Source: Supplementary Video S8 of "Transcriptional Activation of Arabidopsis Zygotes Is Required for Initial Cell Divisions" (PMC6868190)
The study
The authors stain Arabidopsis thaliana ovules and seeds for marks of active transcription, and film zygotes and early embryos inside cultured seeds with or without drugs that block transcription.

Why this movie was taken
It is one of the drug-treatment movies. Seeds isolated from self-pollinated siliques were cultured in N5T medium (Nitsch medium with 5% trehalose) with 0.5% DMSO and, by the main text, 250 µM triptolide (TPL), which causes degradation of RNA polymerase II components. The supplementary legend instead names the drug as AMA (α-amanitin) at 250 µM, probably a slip, so the drug is not fully certain. Both reporters use the WOX2 promoter, described as embryo-specific: H2B-GFP (green) marks nuclei and tdTomato-RCI2b (red) marks plasma membrane. Single panel; each frame is a spinning-disc maximum projection of 10 planes 1 µm apart, with contrast adjusted at each time point. Printed clock (hours:minutes after incubation) runs from 01:00 to 22:00 over 22 frames, about 1 h apart. Scale bar 50 µm.

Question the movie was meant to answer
Under this treatment, does the zygote or early embryo divide during the recording, and if so, when?

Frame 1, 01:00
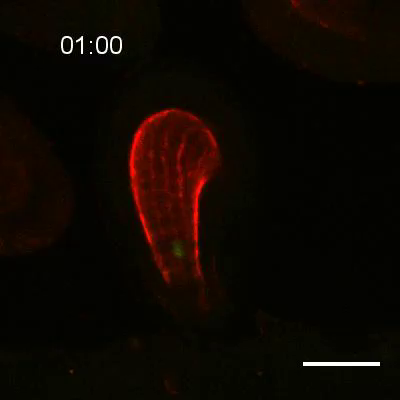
Inside this cultured seed, a fertilised embryo sac holds what appears to be an undivided zygote. Normally, the Arabidopsis zygote sits at the micropylar end, elongates, moves its nucleus toward its apical side and divides asymmetrically. The small apical daughter builds most of the embryo and the longer basal daughter the suspensor. Beside it, endosperm nuclei multiply in a shared cytoplasm. The experiment asks whether the zygote needs new transcripts for that division or can rely on RNA and protein already present. Triptolide depletes RNA polymerase II, whereas α-amanitin, the other drug named, blocks its elongation.

H2B-GFP marks a single weak, slightly elongated nucleus in the narrow end of the sac, presumably the zygote's, with no second nucleus or clear division wall. The strong tdTomato-RCI2b contour is about 55 µm across and well over 100 µm long, too large for a zygote, so it most likely follows the embryo sac or endosperm membrane. This suggests that the reporter is not strictly confined to the embryo; membrane protein inherited from the central cell is one possibility. The streaks in the broad end are probably membrane folds. The zygote's own outline is not clear, so nuclear number will be the main guide to division. At one hour, drug action cannot yet be judged.

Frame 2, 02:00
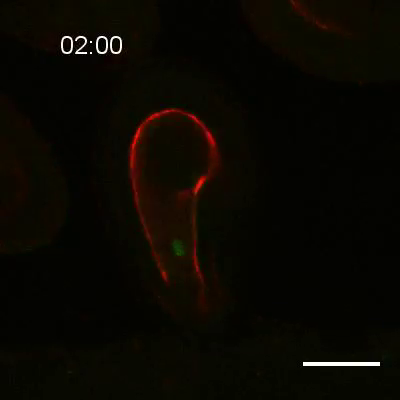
The zygote has not divided: one H2B-GFP nucleus stays in the narrow end of the sac, hardly displaced, with no second nucleus and no new membrane crossing beside it. The nucleus is about 10 µm long and now stands out better, but this is not evidence of continued transcription. Histone made before the drug acted can persist in chromatin, and contrast is reset at each time point.

The endosperm or central-cell membrane keeps its outline, so the sac shows no sign of collapsing. The streaks in the broad end are gone, most likely because the 10 µm stack now cuts deeper, below the surface membrane that carried them, though real membrane smoothing is possible. The broad end now looks like an empty rounded space, probably the large central vacuole, while the faint tdTomato haze toward the nucleus suggests cytoplasm gathered around the zygote. An undivided zygote after two hours could still simply be early in its cell cycle.

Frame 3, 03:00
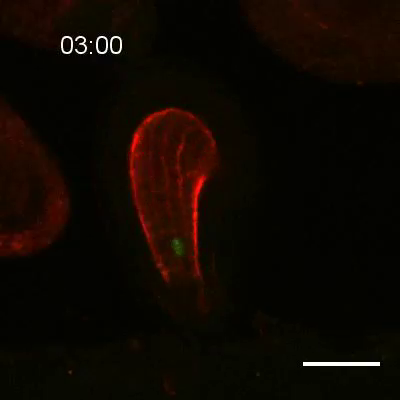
The zygote remains undivided: its single H2B-GFP nucleus keeps its length of about 11 µm, and no tdTomato-RCI2b cross-wall has formed. The nucleus has crept only about 2 µm away from the micropyle since 01:00, in the direction that zygotic nuclei normally migrate before division (PMC10739889), though a shift this small is weak evidence for migration. The nucleus is slightly mottled, but its signal has not condensed into a plate or separated into two chromatin masses, so there is no sign of mitosis. Three hours is still too short to tell a drug-induced arrest from an ordinary interphase.

The lengthwise membrane streaks have returned over the broad end. Their loss and return, with the sac's outline barely changed, favours a shift in the depth sampled over real membrane smoothing. They probably are shallow folds in the endosperm or central-cell plasma membrane, perhaps pressed against surrounding cell files; they do not show the endosperm becoming cellular. The brighter haze in neighbouring seeds probably reflects depth and contrast resetting, not new reporter expression.

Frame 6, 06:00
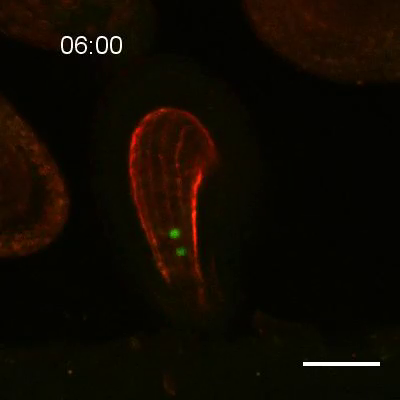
The zygote has now divided its nucleus despite the drug, so its earlier wait was interphase rather than arrest. Its H2B-GFP nucleus crept another 2–3 µm apically and was still elongated and diffuse at 04:00. By 05:00 it had shrunk to one compact, bright mass, its projected area down to less than half, consistent with mitotic chromatin condensation near metaphase. By 06:00 two separate masses lie about 13 µm apart along the sac's long axis, as expected for future apical and basal nuclei. Each lies about 6 µm from where the compact mass stood, so they parted almost symmetrically. Chromatin packing and contrast resetting can explain the brightening without new reporter expression.

Condensation and separation fit within about two hours, so the spindle evidently worked. The cyclins, kinases and tubulin needed were probably already present as RNA or protein, although incomplete drug penetration or slow polymerase loss remains possible. No tdTomato-RCI2b cross-wall is resolved between the nuclei, so cytokinesis and the daughters' unequal sizes are not yet shown. The endosperm or central-cell membrane remains essentially unchanged.

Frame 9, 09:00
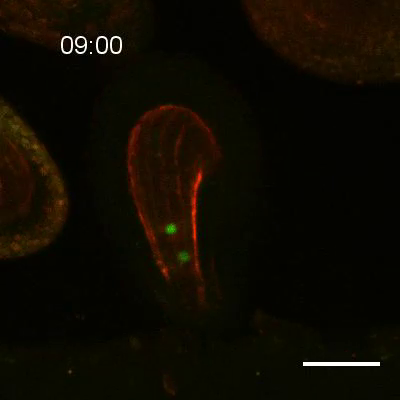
The two daughter nuclei have moved apart and then paused, as expected when a plant cell leaves mitosis and builds its division wall. Their H2B-GFP masses were about 13 µm apart at 06:00, roughly 16 µm at 07:00 and about 20 µm by 08:00, with no further separation by 09:00. Anaphase takes only minutes in other plant cells, so this slower movement is probably post-mitotic positioning along the cytoskeleton, perhaps as a phragmoplast expanded between the nuclei. The rounded, uncondensed-looking masses suggest that both nuclei have returned to interphase.

The basal nucleus stays dimmer and more diffuse than the apical one. Greater depth or looser chromatin could explain this, so it does not demonstrate different daughter fates or transcription. No tdTomato-RCI2b cross-wall is resolved, leaving cytokinesis probable but unproven. The endosperm or central-cell membrane keeps its form; its uneven dimming could reflect focus or contrast and cannot be read as a drug effect.

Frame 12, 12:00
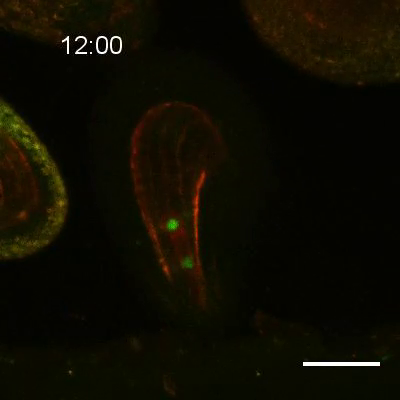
The apical daughter is beginning to show as a separate rounded cell, while the basal daughter has moved its nucleus further toward the micropyle. Around the apical nucleus tdTomato-RCI2b now gives a faint rounded outline about 17 µm across. It is strongest just basal to the nucleus, where a division wall would lie, and fainter signal continues toward the micropyle. The brightest patch is still diffuse, so this supports cytokinesis without resolving a sharp wall. Contrast resetting prevents reading the outline's emergence as new WOX2-driven expression.

The nuclei stayed roughly 20 µm apart until 10:00, then stood about 27 µm apart at 11:00 and held there. The basal nucleus covered most of that distance, about 6 µm, while the apical one barely shifted. This late, one-sided move is probably interphase positioning, driven by the cytoskeleton or by vacuole remodelling in a long basal cell, rather than delayed anaphase.

Both nuclei remain rounded and single, so neither daughter has visibly entered another mitosis six hours after separation. In the same study's DMSO control, both daughters of one zygote divided about 5–6 hours after the first nuclear separation, so a delay may be starting here, but one control embryo cannot establish it.

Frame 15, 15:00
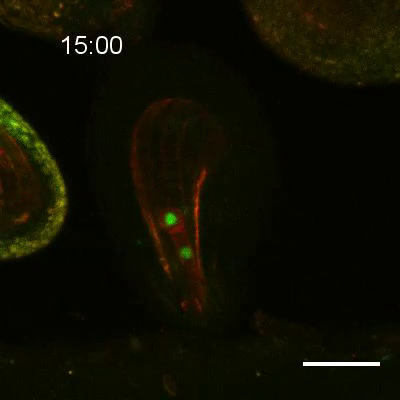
The zygote appears to have completed an asymmetric division despite the drug, so the early embryo now has two cells. tdTomato-RCI2b outlines a small rounded apical cell, about 17–18 µm across, around the upper nucleus. A brighter band on its basal side lies roughly 8 µm from that nucleus and 16 µm from the other, where the cross-wall should be. The wall may have formed before the membrane became clear enough to see. Parallel membranes below it trace a long basal cell toward the micropyle, where bright material visible since 13:00 may be the cell's base or degenerated synergid remnants. If it is the base, the apical cell takes about a quarter of the embryo's length, close to the division plane about 20% from the tip reported for untreated zygotes (PMC10739889).

The basal nucleus's earlier micropylar shift was not lasting: it moved back apically by 13:00, leaving the nuclei about 25 µm apart. Both then drifted apically, partly with the sac. Such reversible movement fits cytoskeletal or vacuolar positioning in interphase. Neither nucleus has condensed or divided nine hours after separation, against about 5–6 hours in the study's DMSO embryo, which suggests a delay but cannot distinguish it from arrest.

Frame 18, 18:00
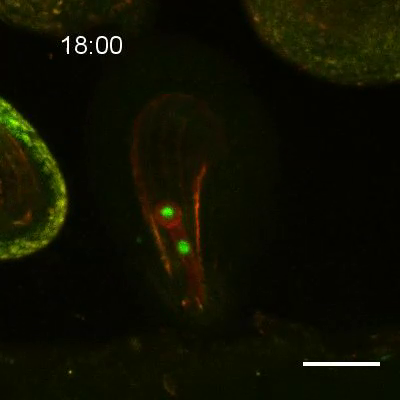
The two-celled embryo stays intact, but neither daughter has visibly divided again 12 hours after nuclear separation. tdTomato-RCI2b outlines a nearly complete sphere around the apical nucleus, about 17–19 µm across and not measurably larger than before. The clearer outline and persistent basal boundary strengthen the case for completed cytokinesis. The apical cell has moved about 4 µm away from the micropyle while the embryo's base stayed put. Some of this is probably basal-cell elongation and some general sac growth, since the sac's far end shifted similarly.

The basal nucleus made another reversible excursion toward the micropyle, to about 28 µm from its sister at 16:00 and back to about 24 µm by 17:00, again suggesting cytoskeletal or vacuolar positioning. Its total H2B-GFP signal was little more than half the apical one's at 15:00 but now matches it. Contrast resetting cannot change a ratio within one frame unless bright pixels saturate, but a change in depth can, as can new histone or DNA replication. The catch-up weakens any reading of their earlier difference as a fate difference. The apical chromatin looks slightly flattened at 18:00, too little to call mitosis.

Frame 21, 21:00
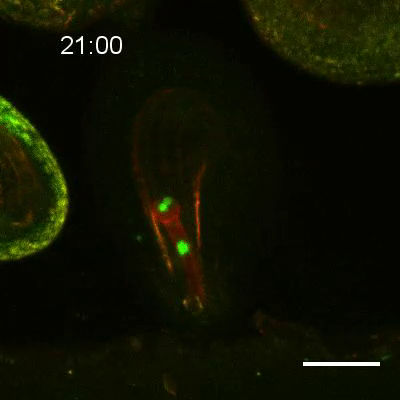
The apical nucleus has changed shape abruptly, so a delayed second mitosis is possible but not established. Its single H2B-GFP mass was rounded at 19:00 and 20:00, but by 21:00 it has two unequal, touching lobes about 5 µm apart and has jumped 3–4 µm toward the apical side of its cell. The lobes lie obliquely, closer to transverse than parallel to the embryo axis, which would suit the apical cell's usual longitudinal division into side-by-side daughters. Anaphase or early telophase would fit, and hourly sampling could easily miss metaphase. Yet no compact, unusually bright mass like the zygote's before its division was caught, and tdTomato-RCI2b shows no new wall. A deformed nucleus, or one that moved while the stack was being taken, explains the shape as well.

If this is mitosis, the second cycle took about 15 hours, roughly three times that of the study's DMSO embryo. Stored RNA and protein may have sufficed, or the block may be incomplete.

The basal nucleus stays single after another brief micropylar excursion of about 3 µm at 19:00. Its H2B-GFP signal now exceeds the apical one's, by about a third; depth, histone accumulation or DNA replication could each contribute.

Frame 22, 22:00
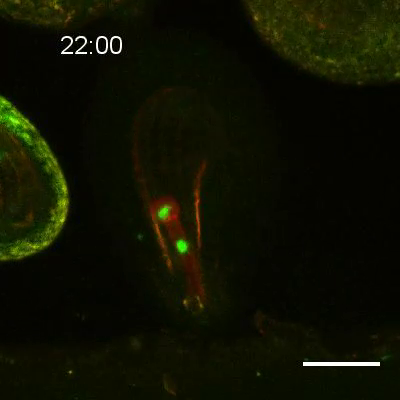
The apical cell has not produced two separated nuclei, so a second division remains unproven. Its H2B-GFP forms one elongated mass, about 9 by 6 µm, with a faint apical shoulder, about 4–5 µm nearer the basal cell than an hour before. A deformed nucleus, or nuclear movement during stack acquisition at 21:00, may explain the two lobes seen then. Two daughters overlapping along the viewing axis remain possible: in the study's DMSO embryo the apical pair also appeared for hours as one elongated mass. Here tdTomato-RCI2b shows a nearly complete sphere, about 18 µm across, with no resolved internal wall.

The basal nucleus remains single and almost in place, so the intact embryo ends the recording with two cells resolved. The zygote divided its nucleus between 05:00 and 06:00, but no second division is established 16 hours later, whereas both daughters in the DMSO embryo divided within about 5–6 hours. The second cycle is therefore long or halted. That could mean stored factors supported the first division and then ran short, but general drug toxicity is another explanation, and more embryos with direct evidence of transcription block are needed to separate them.

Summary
The Arabidopsis zygote completed one division in drug medium, apparently asymmetric, as is usual for this cell. H2B-GFP showed a single interphase nucleus creeping about 4 µm apically from 01:00 to 04:00, a compact mass suggesting mitotic condensation at 05:00, and two masses about 13 µm apart at 06:00. The daughter nuclei moved about 20 µm apart by 08:00, beyond what anaphase alone would probably explain. A faint rounded tdTomato-RCI2b outline surrounded the apical nucleus by 12:00, and by 15:00 a small apical cell, a basal boundary and a long basal cell were clear. The wall itself probably formed earlier, unresolved.

The apical cell then stayed about 17–19 µm across, while the basal nucleus repeatedly shifted and returned and its H2B-GFP caught up with and passed the apical one's. An apical nucleus with two lobes at 21:00 raised the possibility of a second mitosis, but 22:00 showed no separated pair. The surrounding sac kept its shape and lengthened, so the tissue did not visibly collapse. The first division probably used RNA and protein already present, if the drug acted in time.

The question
Yes: the zygote divides during the recording, with nuclear separation between 05:00 and 06:00. The frames at 04:00, 05:00 and 06:00 show this, and 12:00, 15:00 and 18:00 support completed cytokinesis. The legend's phrase "arrested zygotes" therefore does not fit this embryo. The exact time of wall formation remains unknown.

Later division is answered only partly. The embryo ends with two resolved nuclei and no established second division 16 hours after the first; 21:00 and 22:00 leave the apical nucleus ambiguous. In the DMSO control (Video S5), whose zygote divided at a similar time, both daughters divided 5–6 hours later, so the second cycle here is delayed or arrested. A drug effect is likely, but one seed per condition, no measure of transcription and an uncertain drug identity cannot show that the first division is independent of transcription or that the delay comes from losing it. In 500 µM triptolide (Video S6) the visible zygote nucleus stayed single for 27 hours, so this embryo may have been treated too late or too weakly to stop its first division.

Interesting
1. The sac's tdTomato-RCI2b outline fades while the embryo's strengthens: the division boundary rises from about a third of the nearby sac wall's signal at 09:00 to over four fifths at 18:00. The sac also fades in the DMSO and 500 µM triptolide movies, so its loss is not specific to this treatment; inherited protein may be turning over. The embryo may be translating stored mRNA or still transcribing. Confidence is moderate for the relative change, low for the cause, since depth and bleaching contribute. Fixed-contrast imaging and reporter RNA measurements would test it.

2. The basal nucleus makes repeated micropylar excursions of about 3–6 µm and returns within an hour or two. The lowest nucleus in the DMSO embryo also shuttles by several micrometres, so this is probably normal. Actin or vacuole remodelling may drive it; in the untreated zygote the basal vacuole changes shape in an actin-dependent way (PMC10739889). Confidence is high for movement, low for mechanism. Imaging every few minutes with actin, microtubule and tonoplast markers, plus cytoskeletal inhibitors, would separate these.

3. The sac's far end advances roughly 15 µm while the embryo's base stays nearly fixed. The DMSO sac's broad end moved outward more than twice as far over a similar time, so expansion here may be slowed but not stopped, perhaps relying on turgor and existing wall machinery. Confidence is low to moderate, because depth and seed position differ. Full-depth volume measurements with several seeds per condition and verified polymerase loss would test it.

